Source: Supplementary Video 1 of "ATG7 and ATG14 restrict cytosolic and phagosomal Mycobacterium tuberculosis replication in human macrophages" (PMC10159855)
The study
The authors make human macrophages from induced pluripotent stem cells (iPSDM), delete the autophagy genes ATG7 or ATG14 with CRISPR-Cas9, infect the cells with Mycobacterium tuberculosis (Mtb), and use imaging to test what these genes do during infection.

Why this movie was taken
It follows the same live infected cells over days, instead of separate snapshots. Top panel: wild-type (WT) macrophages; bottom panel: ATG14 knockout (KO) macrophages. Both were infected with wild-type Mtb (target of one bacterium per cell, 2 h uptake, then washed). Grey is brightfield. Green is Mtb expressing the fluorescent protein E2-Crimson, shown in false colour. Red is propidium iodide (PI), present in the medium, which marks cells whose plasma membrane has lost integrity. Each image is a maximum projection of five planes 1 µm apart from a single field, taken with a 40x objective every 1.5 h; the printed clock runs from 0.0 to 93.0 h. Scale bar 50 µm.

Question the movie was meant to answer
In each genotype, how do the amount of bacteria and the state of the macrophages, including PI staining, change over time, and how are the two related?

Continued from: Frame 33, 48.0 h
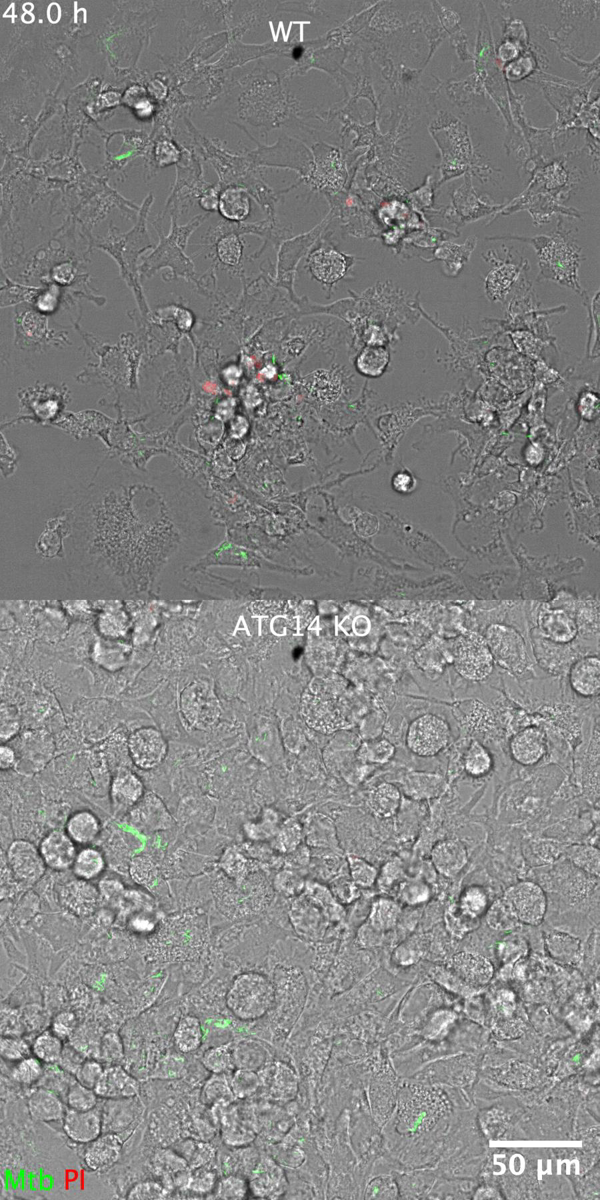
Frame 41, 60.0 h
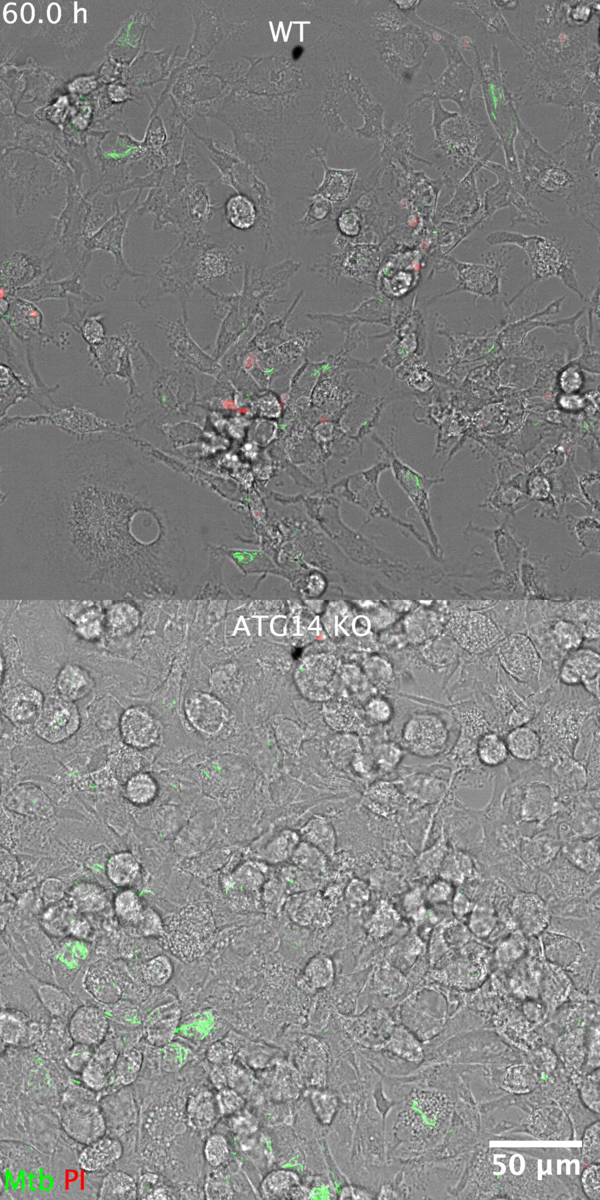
Mtb is now building up inside KO macrophages that still exclude PI. The left-hand cord stays extended until 54.0 h. By 55.5 h its old site is nearly empty, and a compact, curled bundle of similar visible area lies about 50 µm away, more than two cell widths. It shifts about 30 µm further by 58.5 h, then stays as a cell-sized ring. A macrophage probably contracted around the cord or engulfed it and carried it off, so this sudden thickening is not growth. Its curvature suggests confinement within a cell, making the earlier partly extracellular reading less likely now, although identity across the 1.5 h gap is inferred. The lower-central aggregate instead fills in gradually as neighbouring cells gain rods, fitting replication with some gathering. The flat, granular KO macrophage at lower right keeps its rods and remains PI-negative.

WT Mtb also grows: upper-right bacteria form a longer bundle within a spread, elongated cell, and the upper-left bundle persists. PI persists in the lower-central cluster and appears at the left edge and in the upper-right-central group, probably from scattered deaths or moved debris. These heavier WT bundles lie largely apart from PI, so bacterial load and lysis are not yet coupled in either genotype.

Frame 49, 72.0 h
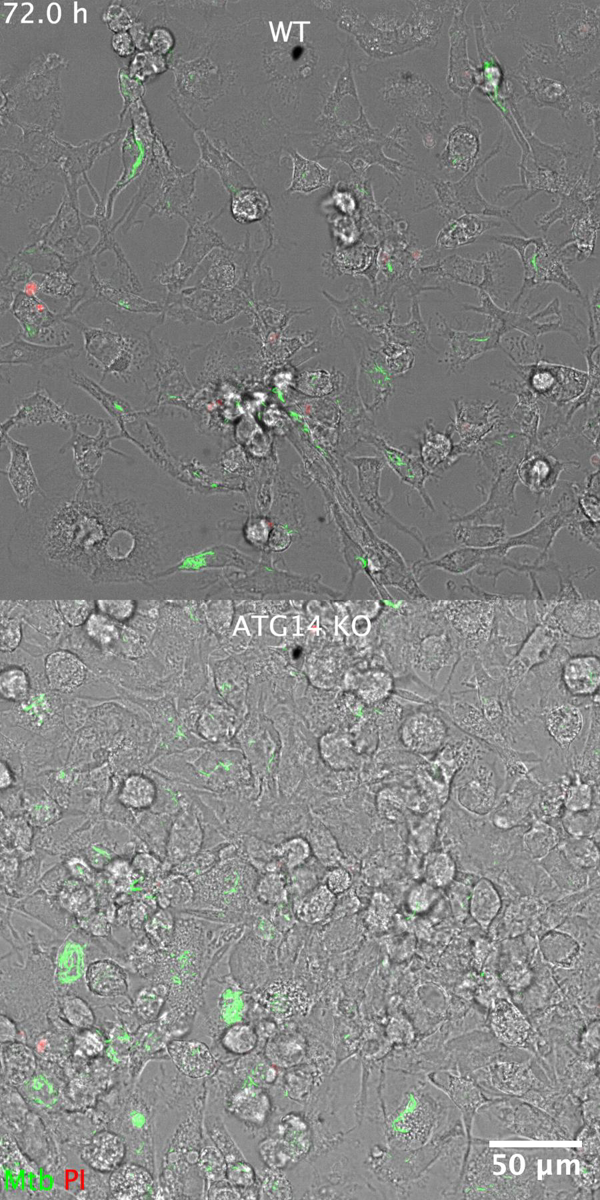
Mtb is multiplying in both genotypes, and the most heavily loaded sites still show no lasting PI entry. Over 12 h its visible area more than doubles in WT and rises about 1.7-fold in KO, so growth is not slower in WT. The KO ring stays in place and its visible area about doubles, fitting replication of attached bacteria better than another folding event. Its hollow shape suggests growth around a nucleus or along a cell's edge, though no clear cell outline confirms this. The lower-central KO aggregate splits by 66.0 h and is compact again by 72.0 h, so moving macrophages are probably redistributing it. A PI speck touches it at 70.5 h and is gone at 72.0 h, too brief to count as its host's death. The lower-right bundle also thickens, and more KO cells carry rods.

A PI-positive body appears at lower left in KO at 61.5 h and persists, probably the first lasting death here, though carried-in debris is possible. It holds no obvious Mtb, so heavy load does not explain it. From 69.0 h a few smaller PI bodies appear elsewhere in KO.

In WT, the upper-left bundle is drawn together at 67.5 h, then stretches along a spindle-shaped cell; the upper-right one becomes associated with a rounding, PI-negative macrophage. PI persists at the left edge and weakens in the lower-central cluster only at 72.0 h, which focus or dispersal could explain.

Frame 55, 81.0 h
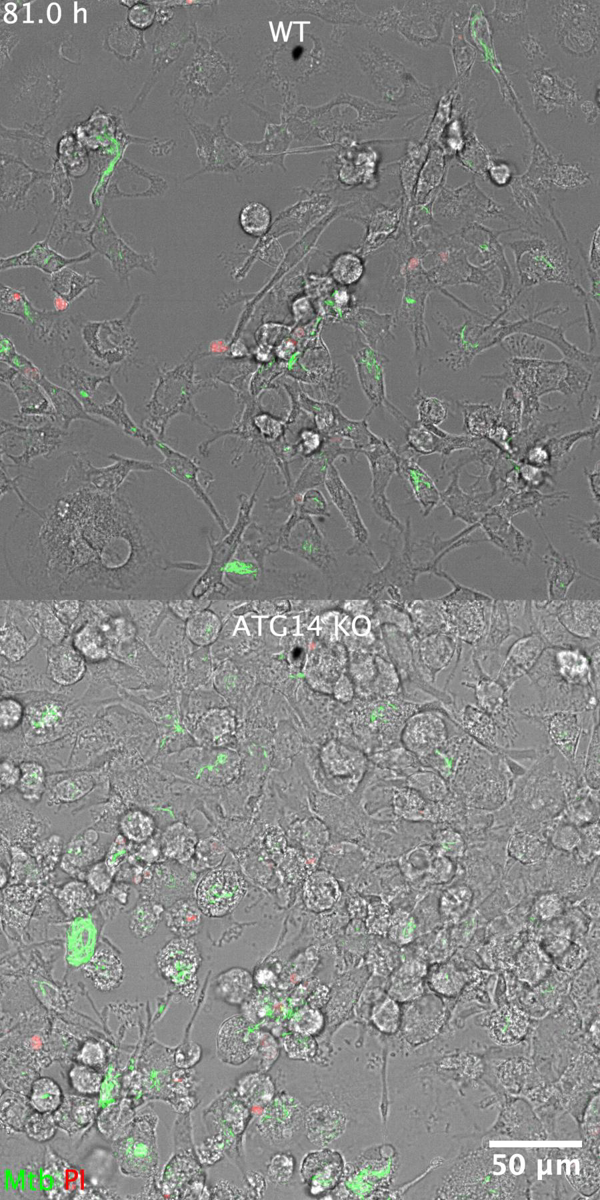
Heavily loaded KO macrophages are losing their stable form, and PI is becoming commoner in that field. KO had about three PI spots at 72.0 h and about twelve at 81.0 h, when their total area first matches WT's. The lower-central aggregate sits inside a rounded, PI-negative cell at 73.5 h, then opens into scattered rods. PI specks lie beside them from 76.5 h, and by 79.5 h refractile macrophages pack around the rods. The host probably failed and neighbours gathered on its bacteria and debris, but ordinary redistribution is not excluded. Two flat, granular macrophages carrying rods also contract and round up while PI-negative, and gaps open around them, so retraction can precede membrane failure.

The ring's visible area grows by about 60% and it creeps about 13 µm. Its lack of PI does not prove a living host. In other work Mtb grew as a clump inside dead macrophages, although those cells usually let in a DNA dye at once (PMC5319838). A corpse that had since lost its DNA would be PI-negative.

In WT, large bundles persist in elongated or spread cells without PI. PI remains at the left edge and in the regrouping central cluster, where some Mtb lies nearby.

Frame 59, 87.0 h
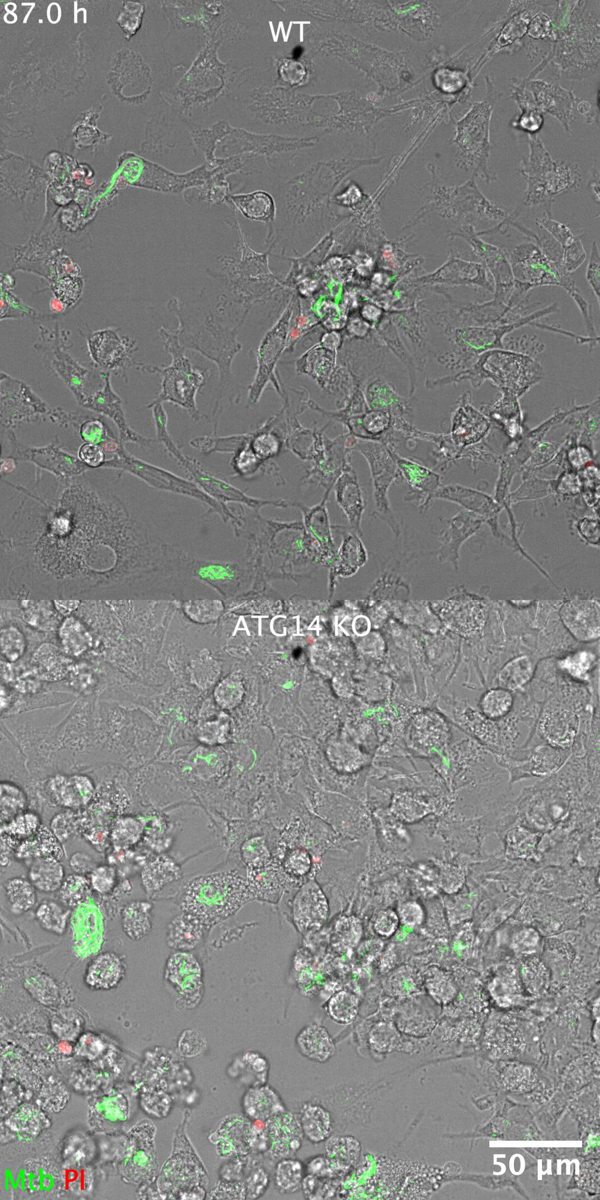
Some heavily loaded KO macrophages are still alive and able to spread, while the layer around them retracts. Smooth, cell-free substrate, almost absent at 72 h, grows from about 2% of the KO field at 81.0 h to about 8% by 87.0 h. A granular cell carrying an arc of Mtb is round at 81.0 h, then flattens and elongates by 84.0 h, with its bacteria curving around a clear, nucleus-like area. This makes rounding partly reversible even late in infection, and supports growth around a nucleus as the origin of the ring, which gains nearly a fifth in visible area and creeps a little further. Another rod-filled macrophage stays spread until 85.5 h, then retracts into rounded bodies by 87.0 h, helping to open the gap.

The lower-central KO group partly lifts off the substrate, going out of focus as its rods dim, then rods reappear in a cluster farther right; the dimming is not evidence of killing. A small KO macrophage keeps one PI speck throughout without whole-nucleus staining, so some late specks are probably ingested debris, weakening the earlier reading that they mark dying hosts.

In WT, macrophages pack around central Mtb with PI at the cluster's margins, consistent with gathering on corpses. The upper-left bundle gains a curled end within a spreading, PI-negative cell.

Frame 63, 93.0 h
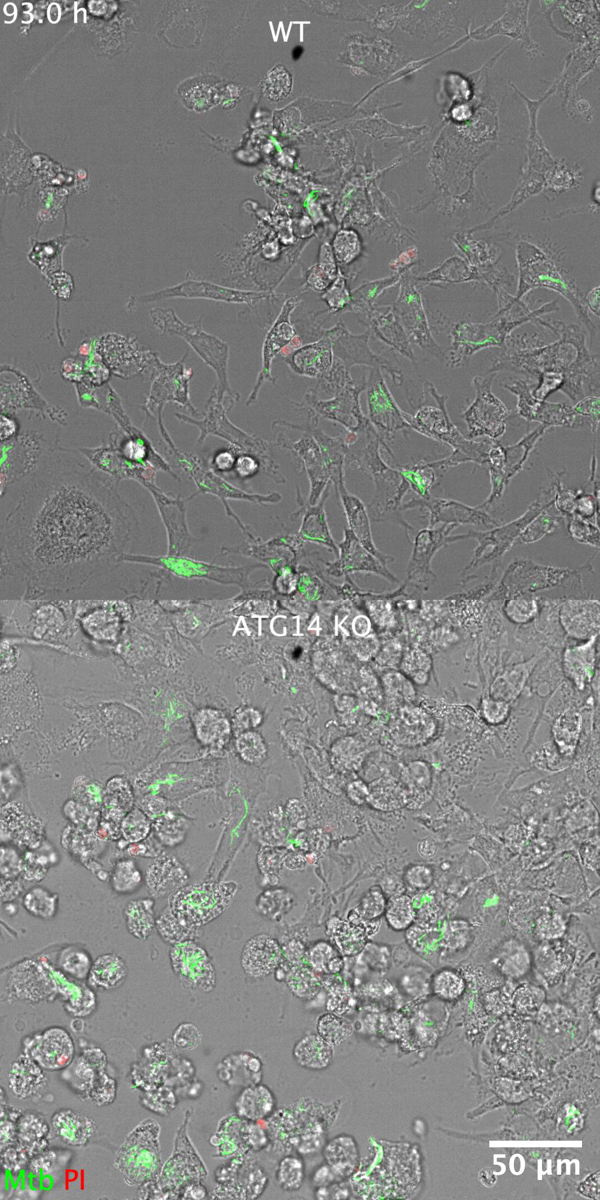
The Mtb ring in the KO field is probably being taken over by neighbouring macrophages. At 88.5 h it has jumped about 20 µm and smooth, rounded cells press onto its lower end; it tilts and deforms, and by 91.5 h has folded into a narrow bundle among them. Contraction of its own host could do the same. Its visible area falls about fivefold. Stacking in a fold or lifting out of the shallow stack could cause that, so it is not evidence of killing, but killing is not excluded. A PI speck at its outer end from 88.5 h may be host remnant, which makes a failed original host likelier. A nearby PI-positive body vanishes from its site after 88.5 h; by 93.0 h a rounded macrophage has a PI inclusion at its edge, consistent with corpse uptake. The arc-bearing granular macrophage shortens but still excludes PI. Cell-free gaps reach about 11% of the KO field.

In WT, a PI-negative macrophage group carries the upper-left bundle across to join the central cluster, which crawls away and loosens, leaving PI-positive bodies behind. The lower-left spread cell keeps its dense load without PI.

By the end, Mtb has grown in both genotypes. KO, almost PI-free for 60 h, now carries PI amounts similar to WT's, but the signal stays local and often misses the heaviest loads. These fields cannot show that ATG14 loss increases lysis, since PI misses DNA-depleted or cleared corpses.

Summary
Macrophages take up Mtb into phagosomes. From other work, Mtb damages these compartments through ESX-1 and autophagy responds to the damage (PMC7710011); ATG14 acts in autophagosome formation and fusion (PMC9653477). At 0 h both genotypes carry sparse Mtb. WT already contains PI-positive bodies, whereas KO is more crowded and almost PI-free. From 1.5 h macrophages round up, cluster and re-spread, reversibly and mostly without PI entry. WT macrophages repeatedly gather around PI-positive material.

Mtb stays scattered through the first day. A lasting KO aggregate is present by 34.5 h, and bundles grow in both genotypes by 48 h. From 60 to 72 h a cell-sized ring of Mtb thickens in KO and rods fill more cells. One KO PI-positive body, probably a lasting death, appears at 61.5 h; PI spots multiply from about 70 h and their area first matches WT's at 81 h. From about 76 h KO macrophages retract, and cell-free gaps grow from almost none at 72 h to about 11% of the field at 93 h. By then many KO macrophages are rounded, while many WT macrophages remain spread or spindle-shaped, some heavily loaded.

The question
The movie answers this partly. Visible Mtb area rises roughly 20-fold in WT by 93 h and 30-fold in KO by 87 h. KO pulls ahead at about 30–36 h, when its signal is already over twice WT's; after that both fields rise at similar rates, and the ratio is just under two by 87 h. KO's lead therefore does not show steadily faster growth, and gathering and focus inflate visible area. PI fluctuates without trend in WT. In KO it rises from almost none to about three-quarters of WT's average over 81–93 h, alongside the rounding and retraction.

Load and PI match poorly cell by cell: the WT spread cell at lower centre-left at 93 h and the KO ring at 60–72 h are heavily loaded without obvious PI. After 70 h, about 40% of KO and 30% of WT PI sightings lie within 6.5 µm of Mtb, against about 15% and 10% expected from area alone. This weak link counts the same spots repeatedly, ignores that cells hold both signals, and includes probable ingested debris. With one field per genotype, unequal density, a shallow stack and no uninfected control, the movie cannot establish that ATG14 loss speeds growth or lysis.

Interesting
First, a KO Mtb cord extended until 54 h became a compact ring about 50 µm away by 55.5 h, then thickened, and folded up again after 88.5 h. Host contraction or engulfment may fold and carry cords, with growth continuing around a nucleus. Folding is fairly likely; the nuclear position is uncertain. Nuclear and membrane labels with deeper, faster stacks would test it.

Second, KO macrophages retract and open gaps after about 76 h, while PI rises only modestly. This could be adhesion loss, or death in which DNA is lost or corpses are cleared. In other work, macrophages that took up dead infected cells often died themselves (PMC5319838), which could spread such a loss. The retraction is clear, its cause is not, and crowding may contribute. Density-matched uninfected KO cells, a live-cell dye, caspase and LDH assays, and ATG14 re-expression would help.

Third, a very broad, flat WT macrophage at lower left (24–93 h) carries little visible Mtb while neighbours fill. Its clear, round compartment, about 18 µm across, is present from 24 to 91.5 h and not evident at 93 h. It may be a fused giant cell with a vacuole, and may restrict Mtb or simply have escaped infection. This is one cell, so confidence is low. Nuclear counts, lysosomal dyes and tracking many such cells would test it.

